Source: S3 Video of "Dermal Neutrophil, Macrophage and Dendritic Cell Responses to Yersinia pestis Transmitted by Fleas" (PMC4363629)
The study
The authors let rat fleas (Xenopsylla cheopis) feed on the ears of anaesthetised mice and film the skin by intravital confocal microscopy, to see how innate immune cells respond to flea bites with or without plague bacteria.

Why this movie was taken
A "blocked" flea carries a Y. pestis biofilm that obstructs its foregut, so it probes repeatedly but often deposits no bacteria. Here 4 blocked fleas were kept on the ear of a LysM-eGFP mouse for 50 min, and no bacteria were detected at the bite. Single panel. Green: eGFP, bright in neutrophils, dim in macrophages. Blue, shown only at the start: Sytox Blue, marking nuclei of cells damaged by the fleas' mouthparts and so the bite sites. Red would show mCherry bacteria; the red seen is autofluorescence of hair and hair follicles. Z stacks every 2 min for 4 h with a 20x objective, starting about 15 min after feeding; clock at lower left. No scale bar in the frames shown.

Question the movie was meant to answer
How do the eGFP-labelled cells in the skin behave around a blocked flea bite when no bacteria are detected there?

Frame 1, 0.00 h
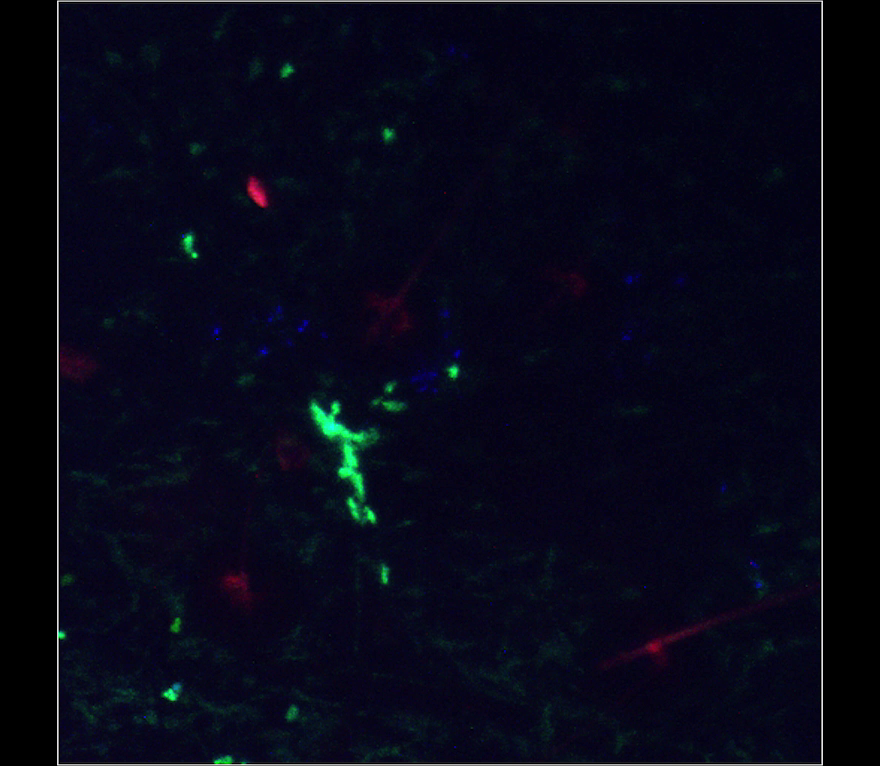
The ear dermis is a collagen-rich tissue, threaded with vessels and hair follicles, that holds resident macrophages but normally few neutrophils. When a flea's mouthparts rupture cells, the debris and the alarm signals from resident cells are known from other work to make nearby vessels adhesive, so that neutrophils stop, cross the wall and crawl up chemoattractant gradients. Saliva, and bacteria if deposited, could add to this. With no bacteria detected here, the movie tests how much response the bite itself provokes.

Damaged cells, marked by Sytox-stained nuclei, lie in several small scattered patches, as expected from repeated probing. Neutrophils, the brightest eGFP cells, are already present about 15 min after a 50 min feed, so early recruitment may have begun before filming. Most are packed into a branched, end-to-end chain beside the damaged patches, with a few rounded or elongated cells between chain and damage and others scattered farther away. The branching suggests neutrophils held in or along a small vessel, though a file of cells along a probing track is possible; vessels are unlabelled, and one frame cannot show movement. The dim eGFP cells in the surrounding dermis are probably macrophages. The mCherry channel shows only follicle and hair autofluorescence.

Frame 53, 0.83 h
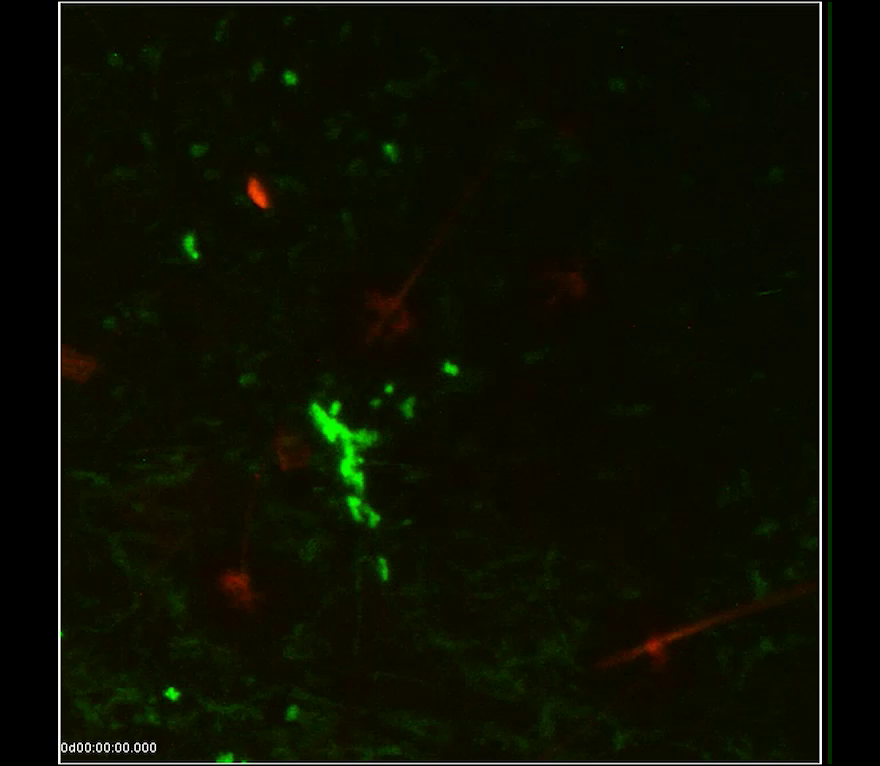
By its own clock this frame is time zero of the series, so the opening view was a held still showing the bite sites, and the interval is probably minutes rather than 50 min. Sytox is simply no longer displayed, so its absence does not mean dead cells were cleared.

Between the two images, a few neutrophils moved or changed shape while most stayed put. Beside the damaged patch, the elongated cell is gone from its place and a cell of similar brightness lies about one cell length closer to the damage, probably the same cell crawling. Its neighbours have rounded up or changed outline, and one scattered cell beside the lower follicle has left or moved out of focus. The branched chain keeps its overall form with only small edge changes, which fits neutrophils confined in or along a vessel, but does not prove it. The dim, probable macrophages hold their positions. There is no sign yet of mass recruitment to the bite.

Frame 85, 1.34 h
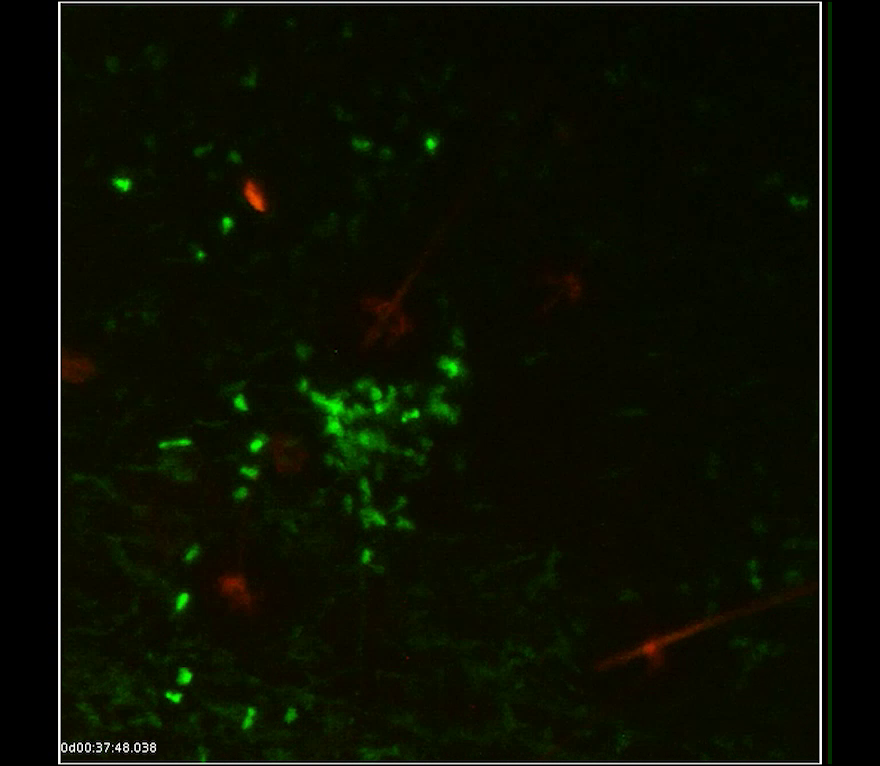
Neutrophils are now leaving the chain and spreading through the dermis, while others arrive by a second route. By the movie's clock this takes about 38 min. The chain is still compact at 5 min, its upper part widens by about 10-20 min, and by the end it has loosened into a broad group of separate cells. The spread runs mainly toward the compact Sytox patch near the central follicle rather than the looser patches, so that spot may be the strongest source of attractant. At about 3 min three rounded neutrophils stand in single file on a faint straight track leading from below the chain, and are gone one stack later. This strengthens the idea that the chain was neutrophils held in or along a small vessel, probably a venule, and now crossing its wall. Dispersal from a probing track remains possible. Many of the spread cells look dimmer, probably because they are deeper or less tightly packed.

On the chain's other side, bright, compact neutrophils appear from about 5 min in a curved file past two hair follicles, still occupied at the end. They are probably following a vessel or tissue path. Recruitment is therefore growing with no mCherry bacteria visible, so tissue damage or saliva may be sufficient.

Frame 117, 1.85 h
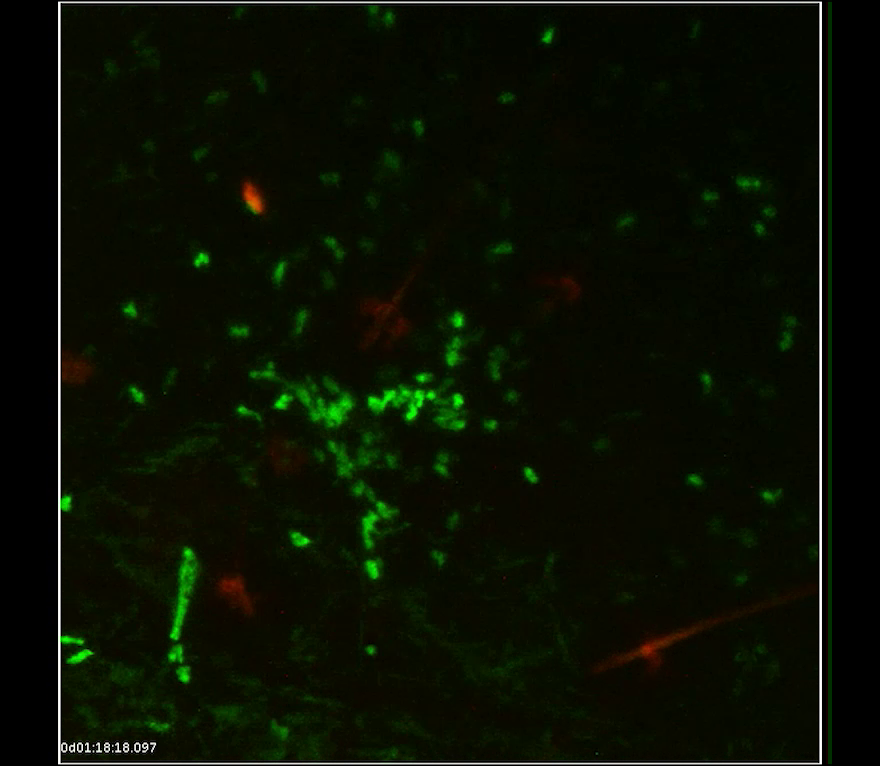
Neutrophils keep being recruited, and those near the damage shift from the old chain site onto the compact Sytox patch near the central follicle. Between about 41 and 78 min the area around that patch covered by bright neutrophils roughly doubles, and from about 57 min many cells form a band reaching it. The looser Sytox patches gain almost none. The cells constantly rearrange into short strands and clumps, so this is accumulation on one damaged spot without yet a tight swarm. Separable neutrophils in the field also rise from about 40 to 65, including regions nearly empty before, so they are probably entering from several vessels.

The second route changes most in form. Separate cells near the lower follicle begin to join by about 51 min, and by 59 min form a narrow, straight rod several cells long. It breaks into a looser file and shortens, then is long and straight again by 78 min, while the stretch nearer the dim follicle beside the old chain empties. Such packing favours neutrophils adhering or crawling inside a small vessel, though a file along its outer wall is possible. No mCherry bacteria are evident.

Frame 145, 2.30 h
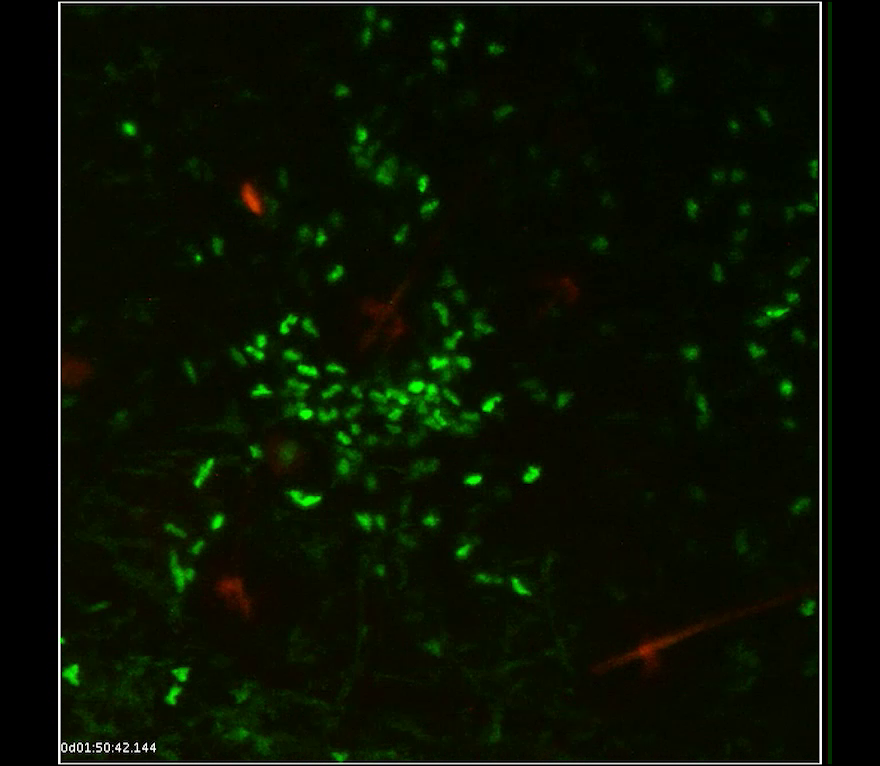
One neutrophil arrests on the compact Sytox patch and others gather loosely around it, while many more now crawl as individuals. From about 86 min by the movie's clock, perhaps a stack or two earlier, a bright, rounded cell keeps the same place through every stack to 111 min, in projection within about half a cell length of the patch centre. Neighbours form short strands ending at it and change from stack to stack, and bright cells cover about twice as much of the area around it by the end. Elsewhere the response loosens: the strand on the old chain's side thins late, and most cells are separate, many elongated like migrating neutrophils. In zebrafish wounds, swarms begin around a single rounded, non-motile pioneer neutrophil (PMC8298094). This cell may be one, though firm adhesion fits equally well.

The second route breaks up. At 86 min the rod bends and extends toward the central group; by 100 min it is a line of separate cells, and by 111 min its lower stretch is nearly empty. Cells appear between it and the centre, suggesting that some leave the file toward the bite, although individual paths are uncertain and others may have moved on along a vessel. Scattered neutrophils remain widespread, without evident mCherry bacteria.

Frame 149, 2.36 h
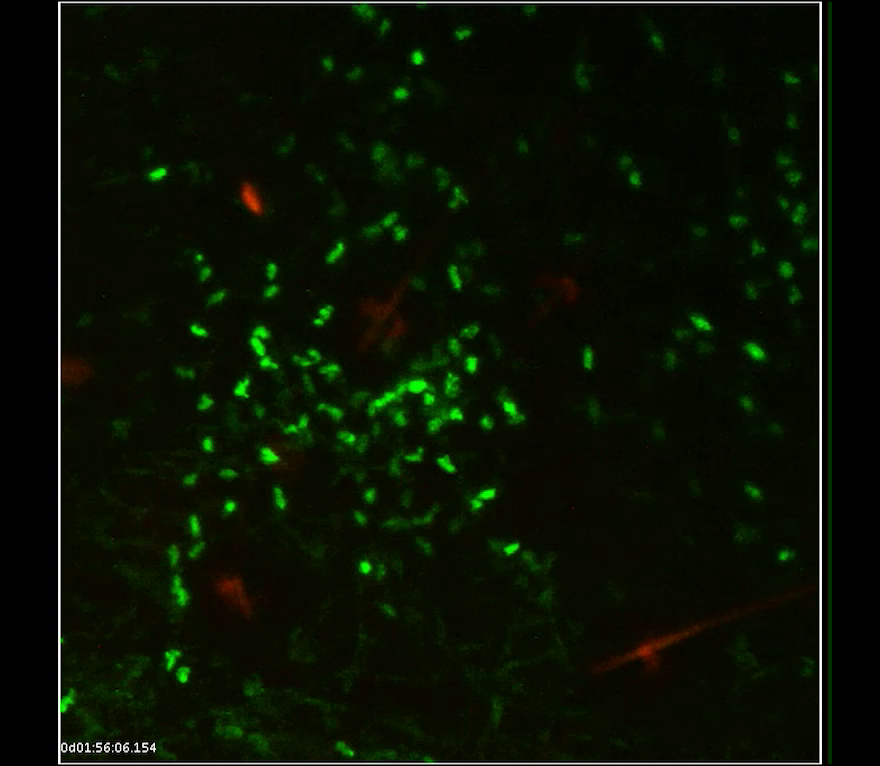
The neutrophils keep crawling and the central group thins outward. A small core stays around the arrested cell on the compact Sytox patch, so the loosening is real but not uniform. In about 5.4 min by the movie's clock, the dense group around that patch opens into separate, often elongated cells with wider gaps, while more lie out to its sides and below. The follicles hold still, so this is cell movement rather than tissue drift. Most cells shift by more than a body length between stacks, which fits fast amoeboid crawling but makes individual paths uncertain.

The very bright, rounded neutrophil stays in place throughout, now for about 30 min. Its neighbours first bunch against it, then form a short, narrow strand ending at it. That cell is probably firmly adherent, with others following a vessel wall or collagen fibre, though brief attraction to it is possible. The strand stays small, so this is not a growing swarm. No mCherry bacteria are evident.

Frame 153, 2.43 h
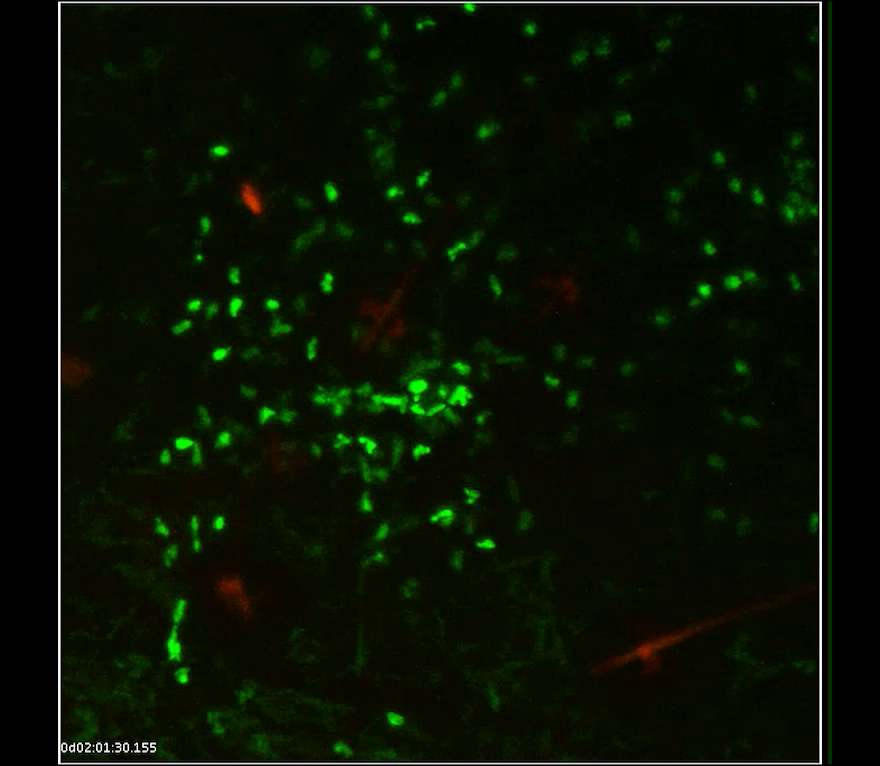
The neutrophils gather again around the arrested cell, so the outward loosening was not a lasting retreat. Over about 5.4 min by the movie's clock, the strand ending at that cell first breaks into loosely spaced cells. By the next stack, neutrophils have joined into a longer, narrow band reaching it from the side where the opening chain lay, while others curve below it and clump beside it, enclosing a small unlabelled gap. The surrounding dermis keeps many separate crawling cells.

The new band takes a different course from the old strand, which weakens the idea of one fixed vessel or fibre track. Local attraction, from the damaged spot beneath or from contact between neutrophils, now seems more likely, though neighbouring vessel branches, or cells packed around a structure in the gap, could also explain it. One stack cannot show whether this grows into a swarm.

Farther out, cells beside the lower follicle again align into a straight rod, so that confined path is still in use. No mCherry bacteria are evident.

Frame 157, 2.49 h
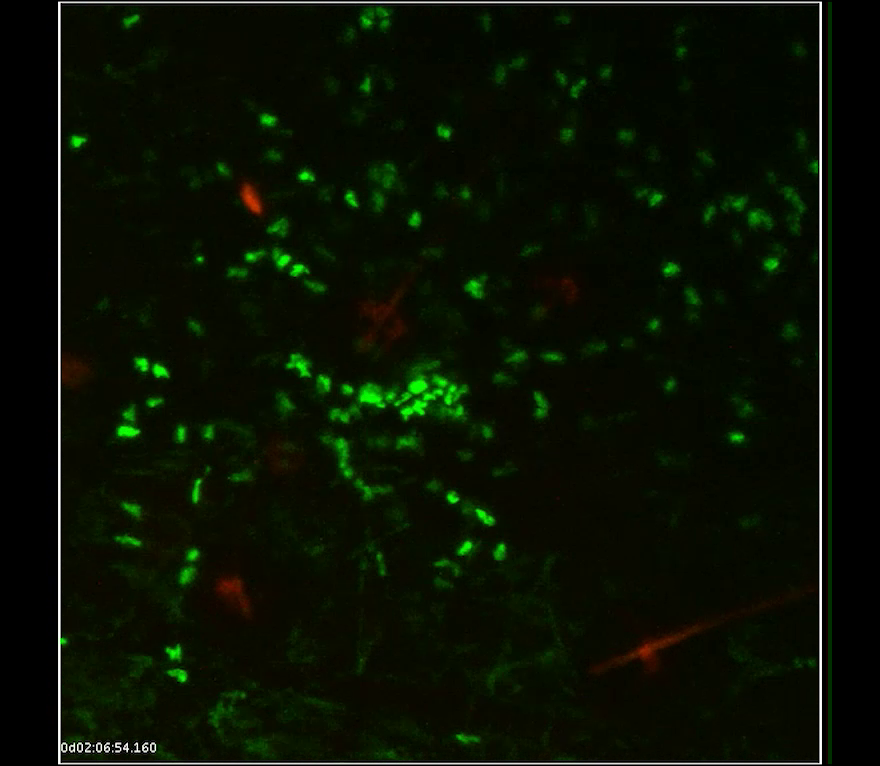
The neutrophils pack more tightly around the arrested cell, so the local gathering lasts through two more stacks, about 5.4 min by the movie's clock. At 124 min the band from the old chain's side bends and loosens, and a bright cell appears close to the arrested one. By 127 min many small or narrow cells crowd against it and the earlier unlabelled gap has filled. This weakens the idea that they were wrapped around a solid structure, although cells at another depth could overlie it. Local attraction to this damaged spot, perhaps relayed through LTB4, is more plausible, but the cluster is denser rather than clearly wider, so a sustained swarm is not shown.

Below the cluster, loose cells join into a new curved file, probably following a vessel or fibre. The rod beside the lower follicle spreads into a long line of separate cells, then largely empties, showing rapid traffic along that path. No mCherry bacteria are evident.

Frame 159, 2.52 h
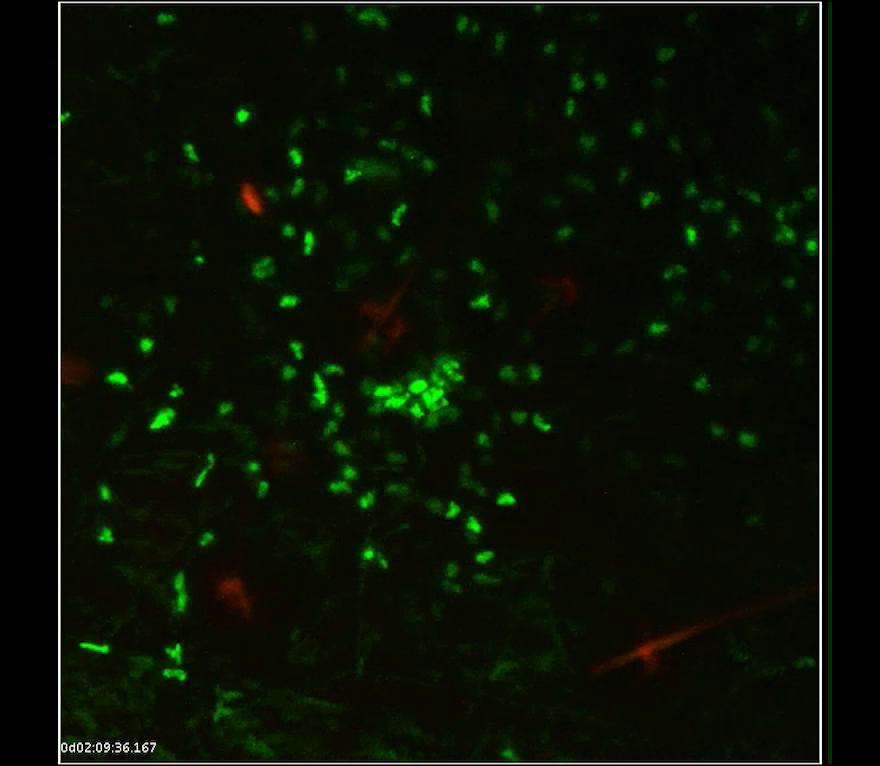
The neutrophils stay clustered around the arrested cell for at least one more stack, about 2.7 min by the movie's clock. That cell has held its place for about 43 min, and the latest gathering around it for roughly 8 min. Larger, plumper profiles press against it on several sides where many small, narrow ones lay before. This probably reflects cells shortening and rearranging as they pack, or neighbours being replaced. The cluster is no wider, and the line of cells joining it from the old chain's side is broken by a clear gap. Attraction therefore seems short-range, holding nearby cells without drawing in a sustained stream, unlike a growing swarm.

Elsewhere the files are brief. The curved file below the cluster separates into individual cells that still lie roughly along the same arc, and a short row near the bright upper follicle also disperses. This fits neutrophils sharing a path and moving on independently, whether along a vessel or a fibre. No mCherry bacteria are evident.

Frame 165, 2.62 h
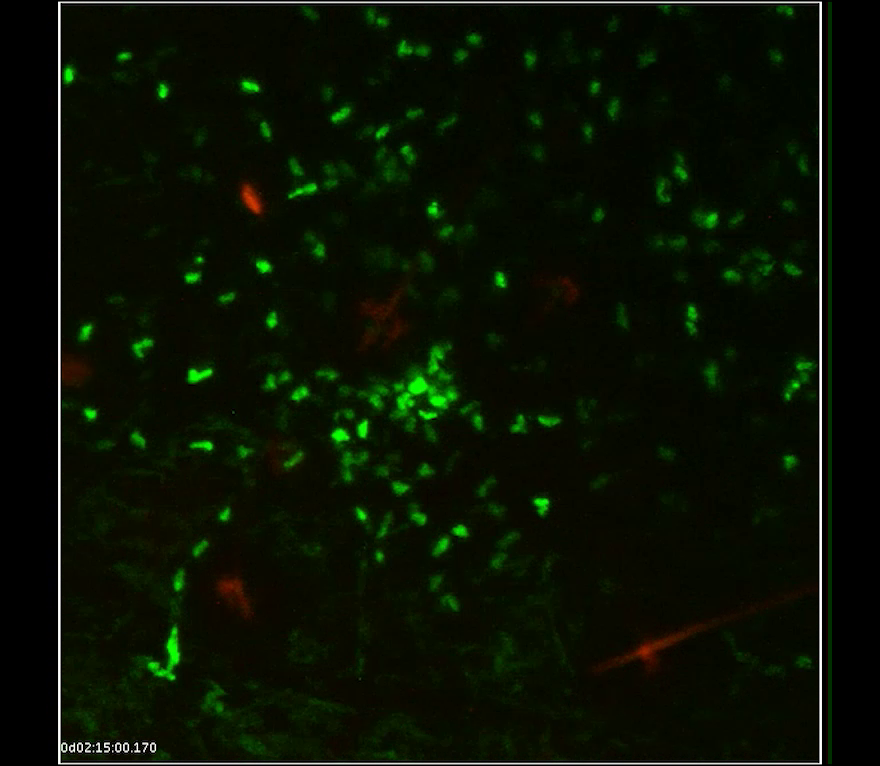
The neutrophils around the arrested cell begin to loosen, so the cluster is not yet a growing swarm. Over about 5.4 min by the movie's clock, that cell stays put and the cluster is still packed at 132 min, with a short branching strand forming beside it. By 135 min the strand has broken up, and the cluster's arm on that side has opened into smaller, dimmer, separate cells. A looser core remains, and bright cells still cover the damaged spot far more densely than before this gathering began, roughly 13 min ago. The hold there is therefore probably real but short-range, although some of the dimmer cells may simply have moved deeper.

Beside the lower follicle, neutrophils line up again by 132 min. By 135 min they are packed into a short rod with a hooked foot, while separate cells continue the line past the follicle and bend toward the central group. Repeated filling of this path, with the same bend toward the centre, favours a fixed route, probably a branching small vessel. Direction of travel is uncertain. No mCherry bacteria are evident.

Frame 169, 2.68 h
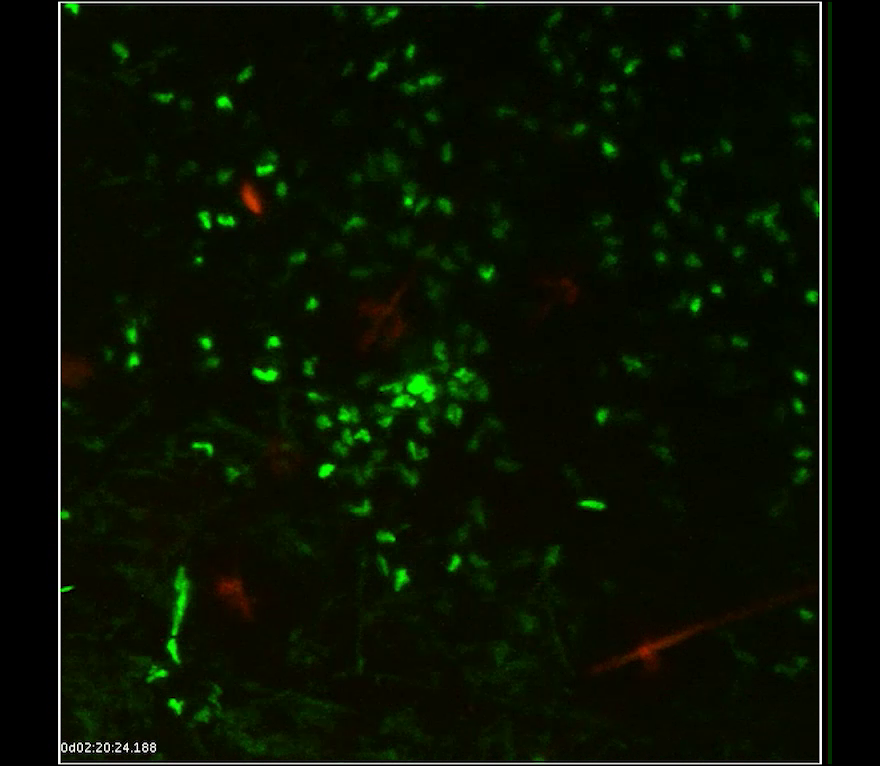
The neutrophils around the arrested cell continue to separate, leaving only a few in contact with it after about 18 min of local clustering. Over about 5.4 min by the movie's clock, this is again not a steady decline. At 138 min narrow cells radiate from the arrested cell, and a loose chain leads to a second clump on the old chain's side. By 140 min that clump has opened into single cells with clear gaps, so it held together less well than the cells over the Sytox patch. The arrested cell could be a pioneer: in zebrafish wounds such rounded, non-motile cells still have intact membranes before swarming, then release chromatin (PMC8298094). Firm adhesion fits equally well, and Sytox is no longer displayed to show its state.

Two strikingly stretched neutrophils nearly in line beside the cluster at 138 min are gone as such by 140 min, consistent with rapid shape change during crawling.

Beside the lower follicle the packed rod lengthens, then its densest part lies farther up while the hooked foot breaks into separate cells and the side bend toward the centre empties. Cells may have moved up the route or been replaced by others. No mCherry bacteria are evident.

